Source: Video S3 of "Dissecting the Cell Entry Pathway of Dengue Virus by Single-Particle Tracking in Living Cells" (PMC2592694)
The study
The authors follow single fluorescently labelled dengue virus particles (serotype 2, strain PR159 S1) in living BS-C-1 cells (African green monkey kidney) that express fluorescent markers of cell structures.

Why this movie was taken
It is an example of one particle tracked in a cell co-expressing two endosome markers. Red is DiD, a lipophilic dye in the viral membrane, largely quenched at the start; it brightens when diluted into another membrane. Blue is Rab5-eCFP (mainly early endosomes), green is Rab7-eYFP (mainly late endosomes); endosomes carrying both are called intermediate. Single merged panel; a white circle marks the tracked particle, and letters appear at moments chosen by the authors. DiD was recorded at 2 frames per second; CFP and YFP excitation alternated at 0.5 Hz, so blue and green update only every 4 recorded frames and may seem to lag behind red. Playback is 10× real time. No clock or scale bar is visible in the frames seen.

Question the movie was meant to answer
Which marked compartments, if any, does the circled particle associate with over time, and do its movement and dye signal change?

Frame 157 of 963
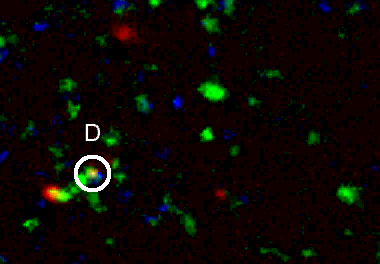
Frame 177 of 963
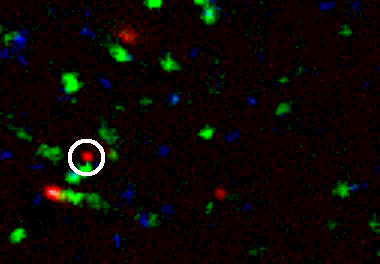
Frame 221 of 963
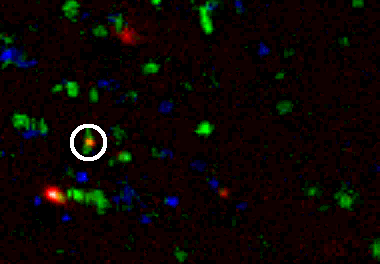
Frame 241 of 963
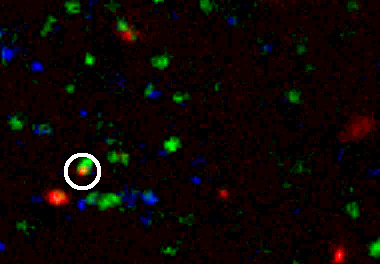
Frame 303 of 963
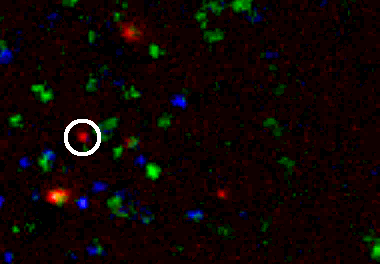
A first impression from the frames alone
Rab7 may reach the virion through repeated encounters with two-ended Rab5/Rab7 bodies whose Rab5 end then separates. Seen: a similar sequence appears three times. A body or cluster bearing Rab7, with Rab5 at one end, meets the carrier; Rab7 then lies on or beside DiD, and the Rab5-bearing part parts from it (about frames 157-177, 304-340 and 660-717). Before the last two encounters the carrier is visibly poor in Rab7 (frames 303, and 633-660). Known: the textbook view is that Rab7 replaces Rab5 on one membrane. Inference: this virion may gain late identity through repeated fusion and fission, with the Rab5 domain left on the partner. Crowding, limited resolution and marker lag could imitate this.

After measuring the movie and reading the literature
Dengue carrier regains Rab7 beside mixed endosome
One dengue particle's carrier twice loses and regains the late-endosome marker Rab7 as other endosomes reach it, but only one of the three proposed encounters shows an early-marker (Rab5) body being visibly left behind, so the claimed three-fold repeat does not hold.

A dengue particle in a cell with labelled Rab5 and Rab7 was proposed to gain late identity three times, each by meeting a body with Rab7 and a Rab5 end that then parts. No test of membrane fusion, content mixing or depth is possible here, so only the movements of the markers can be judged. The full sequence is seen in 1 of 3 encounters, on one particle.

The first encounter, at the authors' label D, does not follow the script. Rab7 was climbing before D, peaked at frame 145 and had fallen by 177, while Rab5 faded where it was over about 18 s. That agrees with the legend, which calls D gradual loss of Rab5.

The second, at E, starts from a true Rab7-poor state and a large Rab7 body arrives: circle Rab7 rises from 3 to 62 in 10 s, and some stays. The Rab5 end, however, is on the partner's far side and comes toward the particle between 329 and 341. It is no longer detected nearby after 353, and no departing body was followed. The legend already reports E as merging of a large late endosome.

The third, around 655-717, is the good case. The carrier shows almost no Rab7 at 631-658 although its dye is no dimmer. It reaches a nearly stationary body with Rab5 and Rab7, Rab7 falls around that body as it rises on the carrier, and the carrier leaves on a long run with Rab7 while the Rab5 body stays. A test for this sequence fires on 1 of 250 displaced tracks. I chose its thresholds after seeing the movie, and it excludes only random overlap. The legend does not mention this event, but its kind is familiar: the paper reports Rab7 gain by merging in 45% and Rab5 exit by splitting in 30% of cases.

Other results speak against a wider claim. Rab5 bodies are no closer to the carrier overall than to displaced tracks. A stricter rise test missed the third encounter. Rab7 often sits 3-5 px beside the dye, so a 'poor' state can be a neighbouring body sliding away, as seems to happen at 629-637. Each marker refreshes only every 2 s.

The full sequence appeared in 0 of 5 other movies, of which only Video S2 shows both Rabs. There a Rab7 dip is followed by a rise as a mixed body joins, without a Rab5 split.

I conclude that Rab7 dips and returns twice on this carrier as partners arrive, but the three-fold sequence is not there. It is a new instance of known merging and splitting, and fusion and fission of dengue-bearing endosomes have been modelled.

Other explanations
1) Repeated fusion with two-ended bodies and fission of the Rab5 end. For: L fits; S7 shows a split. Against: at D Rab7 falls and Rab5 fades in place; at E the Rab5 end approaches and no departing body is followed. Likelihood 0.05 for all three encounters; about 0.35 that L alone is such an event.
2) Touch, overlap or an attached neighbour without fusion: 'poor Rab7' means DiD lies beside a Rab7 body. For: green sits 3-5 px from DiD in many intervals; at 629-637 a green body drops away. The shift of Rab7 at L could be a separate Rab7 body simply following the carrier. Against: long co-movement after 671. Likelihood 0.2 as main account.
3) Focus, bleaching or channel lag. For: circle DiD falls from about 23 to 14 at 335-345 with neighbouring red spots falling less. Against: DiD is not reduced in either Rab7-poor interval. Likelihood 0.1.

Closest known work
Nearest opened: PMC2592694 (source), which reports the same merging and splitting modes over 51 trajectories and names E as a merger. What is left as new: Rab7 loss and regain on one carrier, and the unlabelled encounter L.
PMC8041880 (passages opened): models fusion and fission of endosomes with varying Rab5/Rab7, compared with this dengue data; population level, no single-carrier reversal in the passages read.
PMC10397212 (passages opened): contacts, kiss-and-run and fusion drive APPL1-to-EEA1 conversion; different markers and earlier step.
PMC8980073 (passages opened): Rab5-to-Rab7 conversion by fusion with Rab7 macropinosomes in Dictyostelium; different organelle and organism.
PMC9359993 (passages opened): kiss-and-run of Rab5 vesicles with sorting endosomes; no Rab7 gain in passages read.
Vonderheit and Helenius 2005 (not opened; the id I tried was unavailable; known here only through the source): virus sorted into a Rab7 domain that leaves a Rab5 endosome behind.
PMC4065388 (abstract only): retrovirus co-trafficking with Rab5/Rab7.

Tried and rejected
Global dimming as cause of Rab7-poor intervals: rejected. A common three-fold sequence: rejected by per-encounter traces. Enrichment of Rab5 bodies near the carrier: none. Random overlap as cause of L: unlikely, 1 of 250 displaced tracks, thresholds post hoc. Rises at 785 and 907: treated as positional jitter. I read the source before the later measurements, so checks onward were not blind to it.

